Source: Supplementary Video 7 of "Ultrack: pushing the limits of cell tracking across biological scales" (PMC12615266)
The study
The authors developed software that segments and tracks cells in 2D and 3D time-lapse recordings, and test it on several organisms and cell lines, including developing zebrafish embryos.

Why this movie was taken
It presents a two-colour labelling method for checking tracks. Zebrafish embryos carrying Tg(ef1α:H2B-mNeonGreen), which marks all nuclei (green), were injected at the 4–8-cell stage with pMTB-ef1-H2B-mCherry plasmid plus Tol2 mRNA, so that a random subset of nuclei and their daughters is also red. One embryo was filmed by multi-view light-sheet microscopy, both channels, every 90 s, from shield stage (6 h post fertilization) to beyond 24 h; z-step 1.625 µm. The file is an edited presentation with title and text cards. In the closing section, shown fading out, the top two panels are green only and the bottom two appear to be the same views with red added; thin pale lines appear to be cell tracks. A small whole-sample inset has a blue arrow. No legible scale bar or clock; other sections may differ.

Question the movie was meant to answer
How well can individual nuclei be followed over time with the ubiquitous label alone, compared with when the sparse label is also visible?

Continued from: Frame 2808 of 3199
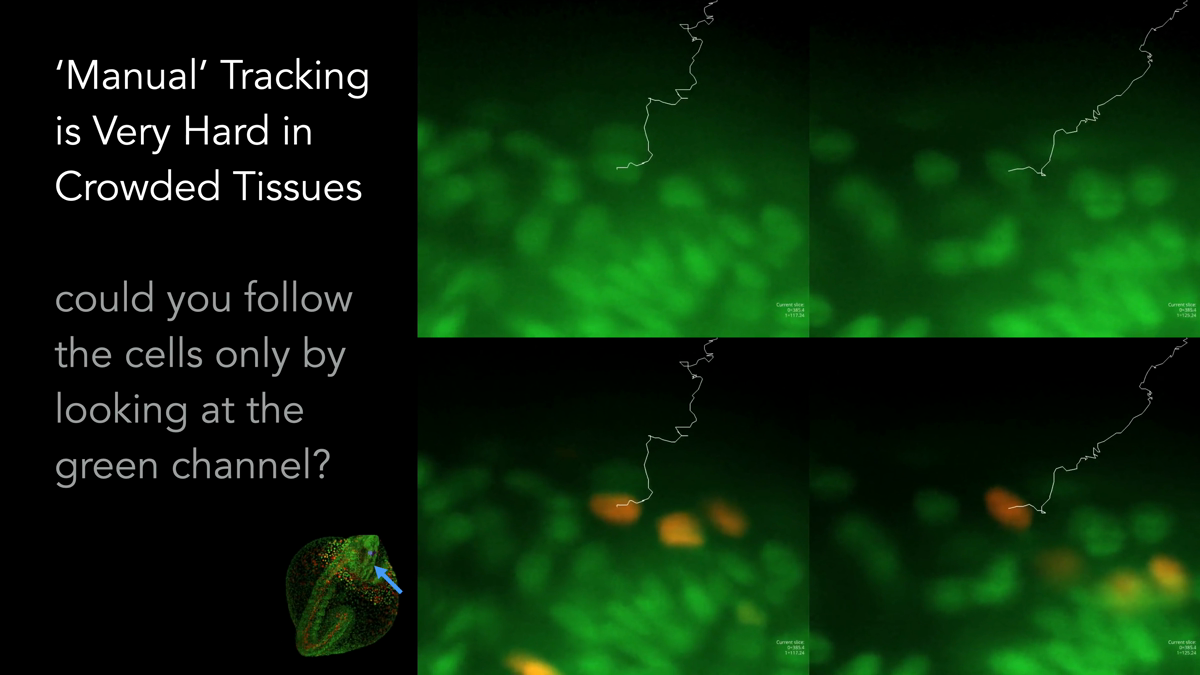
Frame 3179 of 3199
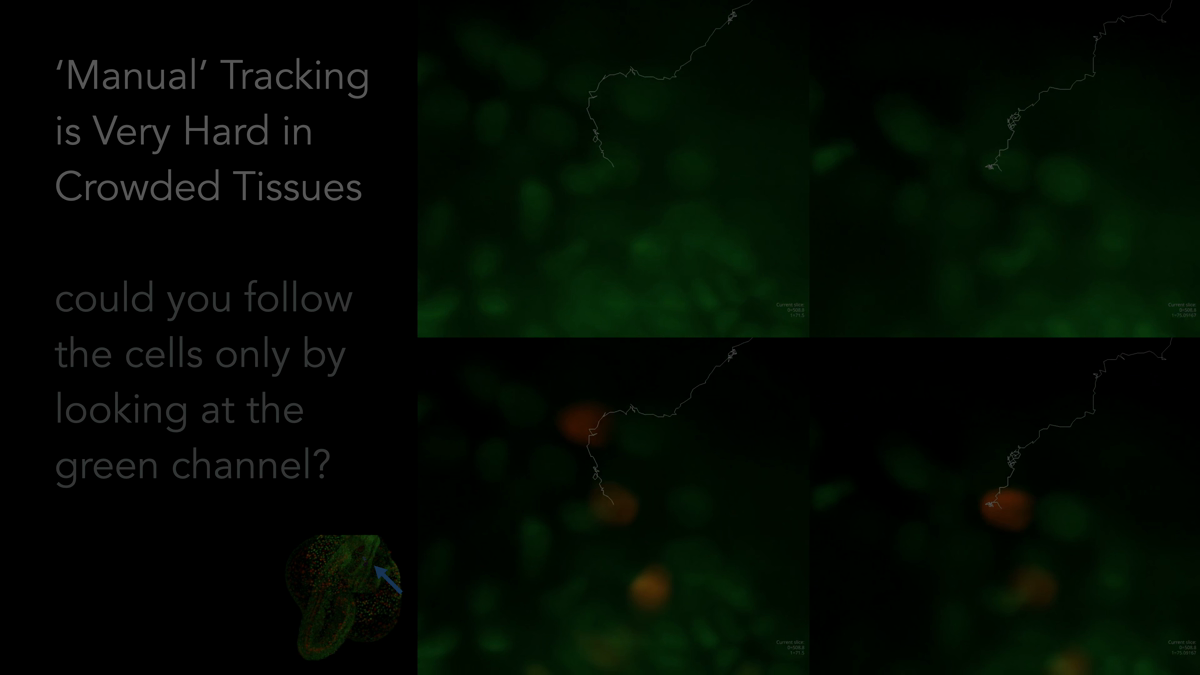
The two tracked granddaughters, daughters of one sister, shift from being carried together to rearranging as near neighbours. Their tracks first lengthen in parallel, then one cell turns sharply inward while the other follows a straighter path with a small knot. Throughout most of the interval, matching spacing and relative brightness show that each cell's main mCherry neighbour is the other tracked cell. The pair closes from about two nuclear widths to about one, then separates to more than two along an inward axis. Bulk drift cannot produce this, and their section planes stay only a few slices apart, so hidden depth explains little of it.

Around them, nuclei become rounder and more separated, and the crowded deep tissue lies further away. This favours loose head mesenchyme over an epithelial covering, though the moving section prevents certainty. The tail also lengthens.

For much of the interval the straighter-moving cell looks richer in mCherry and is nearly lost in mNeonGreen alone, while its partner is partly hidden by bright unlabelled neighbours. The difference largely disappears late, once the surrounding tissue has cleared, before varying again, so it probably reflects overlap and section depth more than unequal expression. No further division is evident, and the final dimming is a presentation fade.

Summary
The zebrafish embryo builds its body axis by moving cells together, intercalating them and adding tail tissue. H2B-mNeonGreen follows all nuclei; inherited H2B-mCherry marks a subset. Filming starts at 6 hpf and runs beyond 24 hpf. The edit replays development, once as a mirror image of the same face, so times here are frame numbers. In the close-ups, however, the slice readout appears to count time points, reaching about 509, or nearly 13 h at 90 s each.

Between frames 113 and 512, flank cells converge into a narrowing dorsal axis and leave widely spaced nuclei over the yolk. Tracks at 722 run into the axis from both sides, supporting convergence over embryo turning alone. By 1156–1506, head shaping and tail extension dominate.

From 1520, one cell is followed closely. It divides by 1744; its daughters travel with the surrounding tissue and settle near the head surface by 2297. Both divide by 2535, giving four granddaughters. These move inward together and line up as one row by 2780. By 3179, the two shown, daughters of one sister, have drawn close and separated again, probably within loose head mesenchyme.

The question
The movie answers this partly. In crowded tissue, mNeonGreen alone often leaves the tracked nucleus indistinguishable from its neighbours, while mCherry identifies it: frames 1520, 2297 and 3179 show this. Divisions are especially vulnerable, because daughters merge with surrounding nuclei (1744, 2535). Wider spacing helps some cells, but a weakly mNeonGreen-labelled nucleus can still disappear.

mNeonGreen-only tracking can succeed: at 1289 a lone flank route is reproduced closely. However, fragments appear, and a tail path diverges by 1506. Sparse labelling also weakens where mCherry cells cluster, as in the cord at 722 and in the row of four relatives at 2780. One close-up lineage and no visible error counts mean the improvement is not quantified.

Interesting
1. The sister cells divide in turn between frames 2297 and 2535, about 12 time points apart (roughly 18 min) after a cycle of about six and a half hours. Their cycles may stay similar after inheritance from one mother, or shared surroundings may set them. The sequence is secure, the times depend on reading the slice counter as 90 s steps, and the cause is unknown. Comparing division lags in many sister pairs and unrelated neighbours, with a FUCCI cycle reporter, would test this.

2. Large mCherry nuclei with little mNeonGreen spread over the yolk near the head (512, 722), wider than the covering nuclei around them. They could be yolk syncytial nuclei carried by a shared flow, or migrating hatching gland precursors. Their size and weak mNeonGreen lean toward the syncytium, but both may be present. A membrane label would show whether they share cytoplasm; a hatching gland marker would test the alternative.

3. The granddaughters stay together as a family: all four gather into a row (2780), and two then approach and separate (3179). Shared tissue flow may keep relatives together until they enter loose mesenchyme, perhaps neural crest-derived, where they can rearrange. The row and the separation are fairly secure, tissue identity speculative. A sox10 reporter and full 3D tracks of the clone and its unlabelled neighbours would test it.

